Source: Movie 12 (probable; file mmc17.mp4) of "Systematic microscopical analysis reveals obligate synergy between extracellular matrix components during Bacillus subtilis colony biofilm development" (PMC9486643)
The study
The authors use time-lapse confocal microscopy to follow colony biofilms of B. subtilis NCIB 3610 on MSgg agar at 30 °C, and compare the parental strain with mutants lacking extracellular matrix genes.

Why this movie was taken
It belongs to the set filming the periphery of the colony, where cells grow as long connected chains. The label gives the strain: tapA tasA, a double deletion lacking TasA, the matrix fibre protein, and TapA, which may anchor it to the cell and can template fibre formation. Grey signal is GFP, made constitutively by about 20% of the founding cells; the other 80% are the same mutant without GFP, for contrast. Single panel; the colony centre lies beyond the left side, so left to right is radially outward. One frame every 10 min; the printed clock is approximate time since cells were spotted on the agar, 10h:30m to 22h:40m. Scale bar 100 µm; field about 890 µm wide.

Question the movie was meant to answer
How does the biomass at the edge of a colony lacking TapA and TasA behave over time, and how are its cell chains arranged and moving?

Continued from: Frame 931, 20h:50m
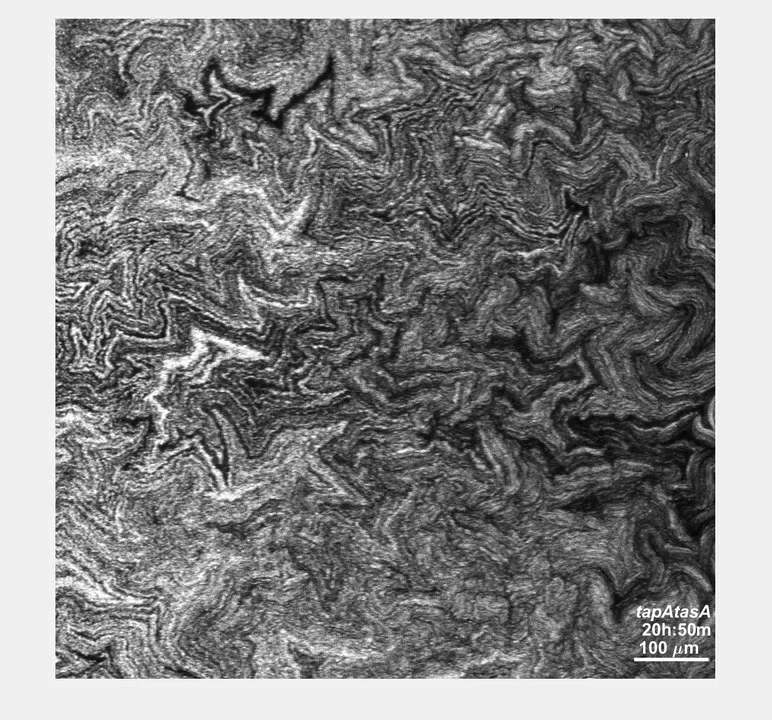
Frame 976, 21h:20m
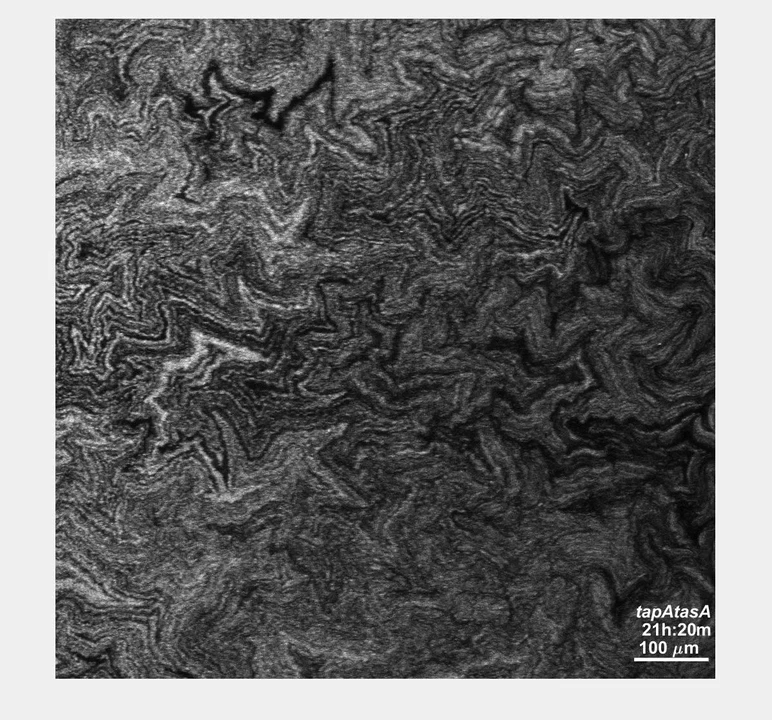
The interior stays jammed for another 30 min, but the chains near the rim are still slowly refolding. The jagged clefts, the narrow V-shaped lane and the zigzags of the interior keep their positions and angles. Near the rim, net outward travel is only 1-2 µm, yet strands there lengthen by about 4%, and some bundles crumple further as dark spaces between them narrow. Growth there is fading rather than finished, and almost all of what remains goes into folding. Interior chains neither slide nor spring straight, so the folds laid down during expansion persist without TasA or TapA. Their persistence implies either that little compression remains or that crowding and agar drag, perhaps with exopolysaccharide, hold it in place. Slowed growth and growth into layers above the imaged plane remain possible.

GFP falls, recovers and falls again between successive frames while interior strands stay put. Cells could not lose and regain a stable, constitutive reporter that fast, so the brightening in the last note was imaging or focus, and the final dimming is not evidence of death or thinning.

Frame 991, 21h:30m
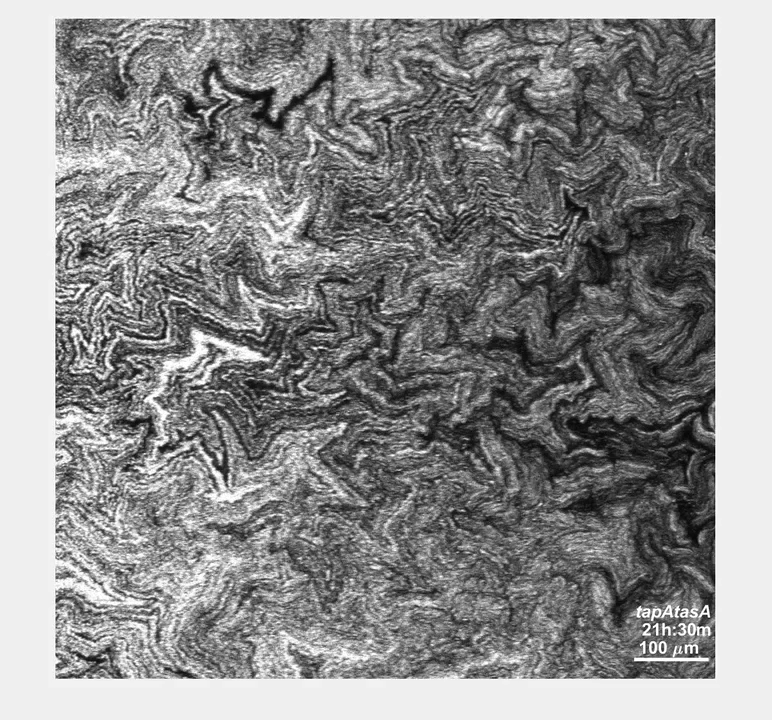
The chain mat remains jammed: over these 10 min no fold visibly travels, opens or tightens. The narrow V-shaped lane, the jagged clefts and the interior zigzags keep their positions and angles, and so do the hooked folds near the rim. Any remaining elongation is too slow to see in one interval or is going into layers outside the imaged plane.

GFP rises across the whole mat over this unchanged pattern, reversing the last dimming, so imaging or focus remains the likely cause. The stronger signal does show that the chains nearer the colony centre still lie as fine, parallel labelled and unlabelled strands, so they have not broken up or mixed without TasA or TapA. The deepest clefts stay dark while their borders brighten, which fits lanes with few or no GFP-positive cells, either non-GFP siblings or true gaps.

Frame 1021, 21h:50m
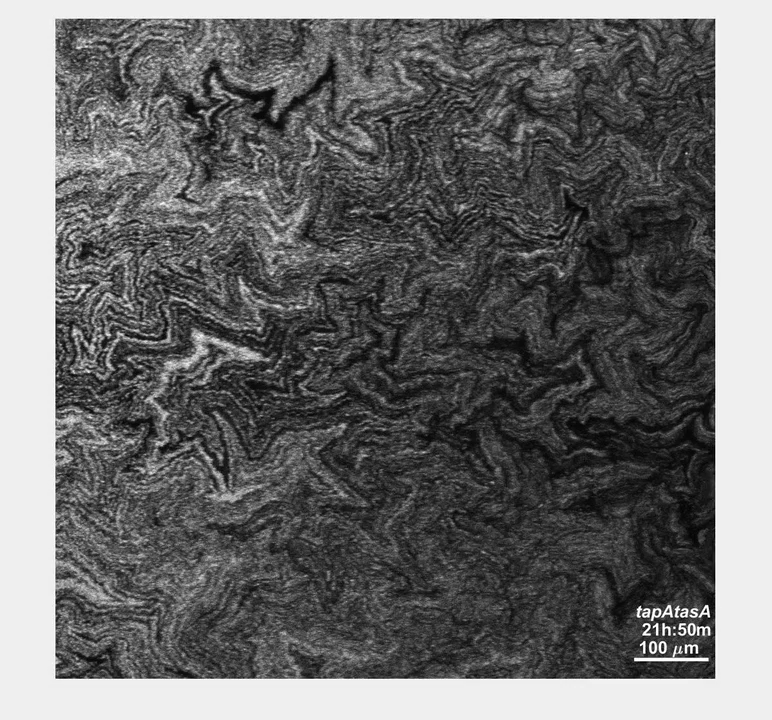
The chain mat stays locked in place for another 20 min, with no fold visibly travelling, opening or tightening. The limbs of the narrow V-shaped lane, roughly 80-100 µm long, keep their length and angle to within a few micrometres, as do the jagged clefts, the interior zigzags and the hooked folds near the rim. If these chains were still doubling in length every hour or two within this plane, each limb would have gained about 10 µm or more and bent visibly. In-plane elongation has therefore probably become much slower, although growth into layers above cannot be excluded.

GFP holds steady for 10 min, then drops across the whole mat in the next 10 while labelled and unlabelled strands stay distinct and in register. This again suggests imaging or focus rather than lysis, and the lineages still lie in coherent bundles without TasA or TapA.

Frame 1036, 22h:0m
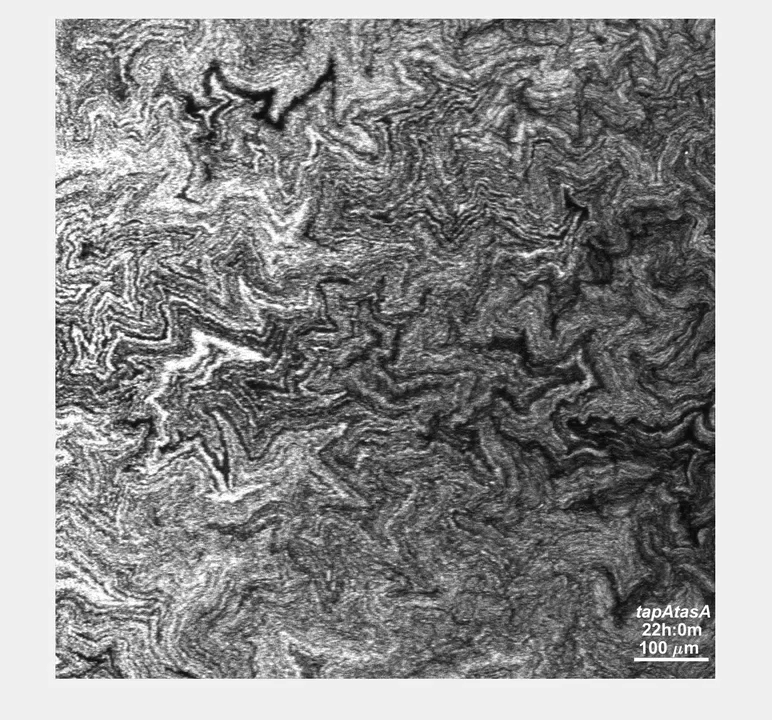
The chain mat stays jammed for another 10 min, and no fold visibly travels, opens or tightens. The narrow V-shaped lane, the bright zigzag bundle beside it, the jagged clefts and the hooked folds near the rim all keep their positions and angles. This adds a little support for slow in-plane elongation, though a single interval is a weak test and growth into upper layers remains possible.

GFP rises across the whole mat over the same strands, reversing the last drop, so imaging or focus is again the likely cause. The stronger signal is still informative: the ordered bundles sharpen into labelled and unlabelled lanes, but the felt beyond the tip of the V-shaped lane stays fine-grained. Low signal alone therefore does not explain its texture. Chains there are probably more tightly folded, more finely interleaved with non-GFP siblings, or overlapping in depth, so lineage order without TasA or TapA varies from place to place.

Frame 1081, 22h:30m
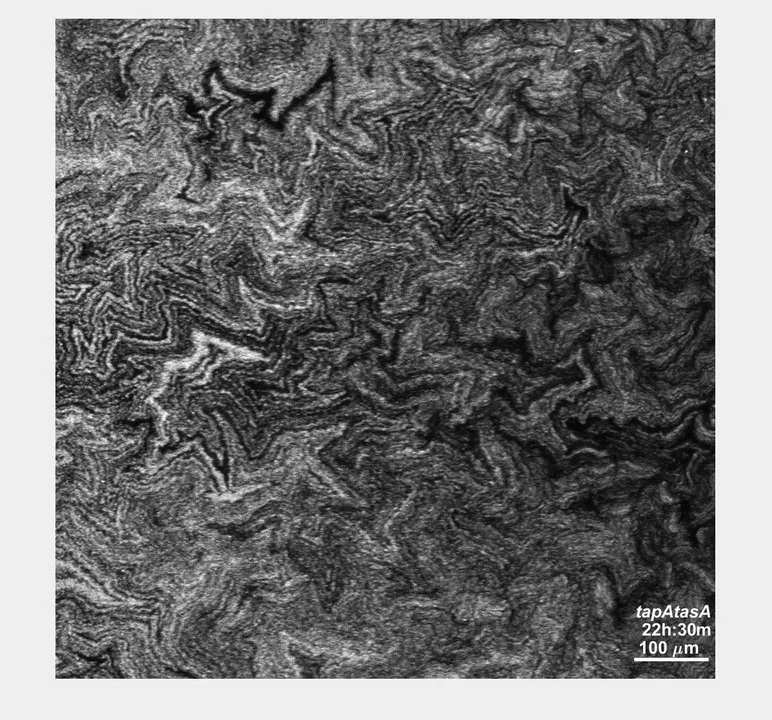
The chain mat stays jammed for another 30 min, which tests in-plane growth better than the last short interval. The narrow V-shaped lane and its bright tip, the jagged clefts, the interior zigzags and the hooked folds near the rim all keep their shapes and positions to within a few micrometres. At a 2 h doubling time, a 100 µm limb would have gained nearly 20 µm, so elongation in this layer has probably become very slow, from nutrient depletion or crowding. Cells above it could still be growing unseen. With neither TasA nor TapA, the folds also show no sign of relaxing.

GFP stays strong for 20 min, then drops across the mat in the last 10, with labelled and unlabelled strands still in register, so imaging or focus is likelier than lysis. Fine strand detail in the felt toward the rim changes slightly while the larger folds around it stay put, perhaps because a slightly different depth of overlapping chains is being imaged.

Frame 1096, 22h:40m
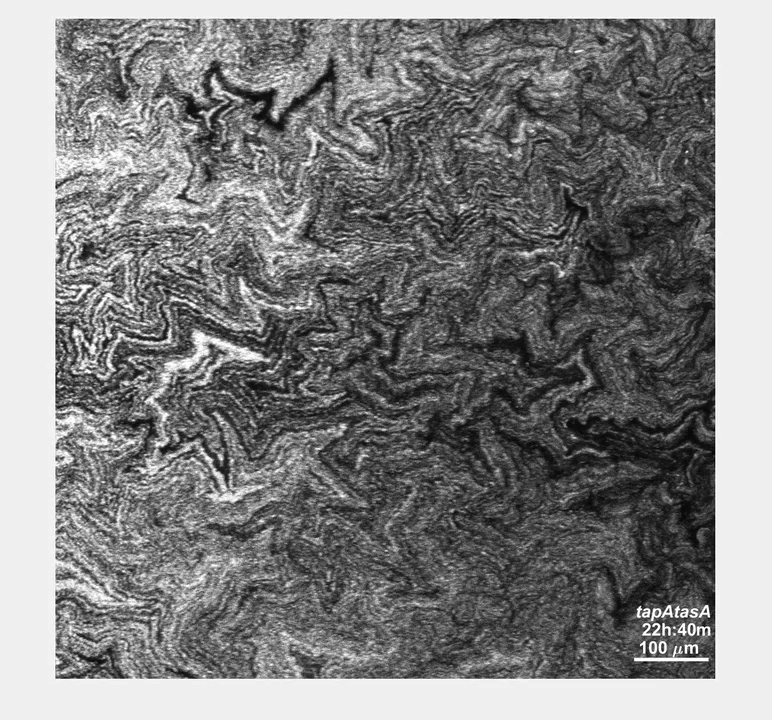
The chain mat ends the movie jammed: over these last 10 min no fold visibly travels, opens or tightens. The jagged clefts, the bright wedge-shaped bundle and the zigzags beside it keep their positions and angles, as do the hooked folds nearer the rim. One short interval adds little to the case for very slow in-plane elongation, and growth in unseen upper layers remains possible.

GFP rises across the whole mat, by about a third nearest the colony centre and about a fifth further out, while every strand stays in register. A change in imaging or focus, with a slightly tilted or shifted plane, probably explains this better than a sudden burst of constitutive expression.

Across the movie, chains lacking TasA and TapA still stayed in coherent bundles, buckled together and carried the edge outward. Folds nearer the colony centre then held their shape, while outer chains went on lengthening and refolding for hours before they too came to rest. The fibres are therefore not essential for this behaviour, though whether they alter its speed or fold size needs the parental strain for comparison.

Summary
The *B. subtilis* cells at this colony edge stay linked after division, so growth lengthens bundled chains that push on their neighbours, buckle and carry the edge outward. At 10.5 h folded loops already form the rim. From 10.5 to about 16.2 h the edge crosses roughly 700 µm of agar, slowing from about 3 to 2 µm/min before it leaves the field. Biomass just behind the front moves with it while deeper biomass hardly moves. Strands near the rim lengthen by about 0.5-0.6 per hour, doubling every 70-80 min or so, and this rate falls to about half some 400 µm further in, so a broad growing band probably drives expansion. Strand length grows faster than area, and strands behind the front brighten relative to the rim, so the mat probably also packs tighter or thickens.

Growth then fades from the inside out. Chains nearest the centre hardly lengthen in the imaged plane after 17 h, and deep clefts keep their shapes from 17h:10m to the end. The outer chains slow gradually: their strands still lengthen by about 0.3 per hour at 18h:20m-19h:20m, 0.14 at 19h:40m-20h:40m and almost nothing after 22 h. Outward travel there falls to about 0.1 µm/min by 20 h, so the new length goes into folding, and smooth arches at 19h:20m are crumpled by 21h:30m. Drag, crowding and perhaps exopolysaccharide probably hold the mat; nutrient depletion or growth into upper layers could contribute to the apparent arrest.

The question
The movie answers this partly. Chain arrangement is clear: without TapA and TasA, strands run in parallel bundles through loops (10h:30m), arches and zigzags (17h:10m), then tighter, finer folds (19h:20m to 22h:40m). Biomass motion is also clear: rapid outward advance until about 16h:10m, steeply slower toward the centre, then creep and prolonged refolding of the outer chains. Neighbouring strands bend together and lengthen as they fold, which fits growth-driven pushing better than swimming, though surfactant or osmotic spreading could assist. The movie does not resolve single-chain connections, upper layers or the later front. Chaining and buckling do not require these proteins, but their normal contribution needs the parental strain. In companion movies, one field each, single *tapA* and *tasA* mutants advance about as fast or somewhat faster (about 250-300 µm from 12h:10m to 13h:50m, against about 230 µm here), whereas an *epsH* mutant advances only about 90 µm yet still folds into loops. On a related medium, *tasA* loops were smaller and more folded than wild type (PMC4403855).

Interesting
1. The mat sets from the inside out. Strands near the centre stop lengthening in view by about 17 h, while outer chains keep growing and refolding for hours. Older regions may run short of nutrients, or drag may build up. I am confident of the pattern, unsure of the cause. Single-cell elongation rates by depth, or fresh nutrients supplied locally, would separate these.

2. Outer folds become finer as outward travel fades (17h:10m, 19h:20m, 21h:30m). Strands there still lengthen measurably, so confined chains probably buckle at shorter wavelengths. Confidence is fairly high for the lengthening, moderate for the cause, because a changing imaged layer could add to the fine texture. Z-stacks with fold-wavelength measurements, at different agar stiffnesses, would test it.

3. Sharp clefts without GFP signal persist for over five hours beside bundles, and a pocket is carried outward about 50 µm from 17h:10m to 19h:20m before stopping. They could be non-GFP lineages, or gaps, perhaps serving as fluid channels. Confidence in their identity is low. Labelling the siblings with a second fluorophore and adding a fluorescent dextran would distinguish them.

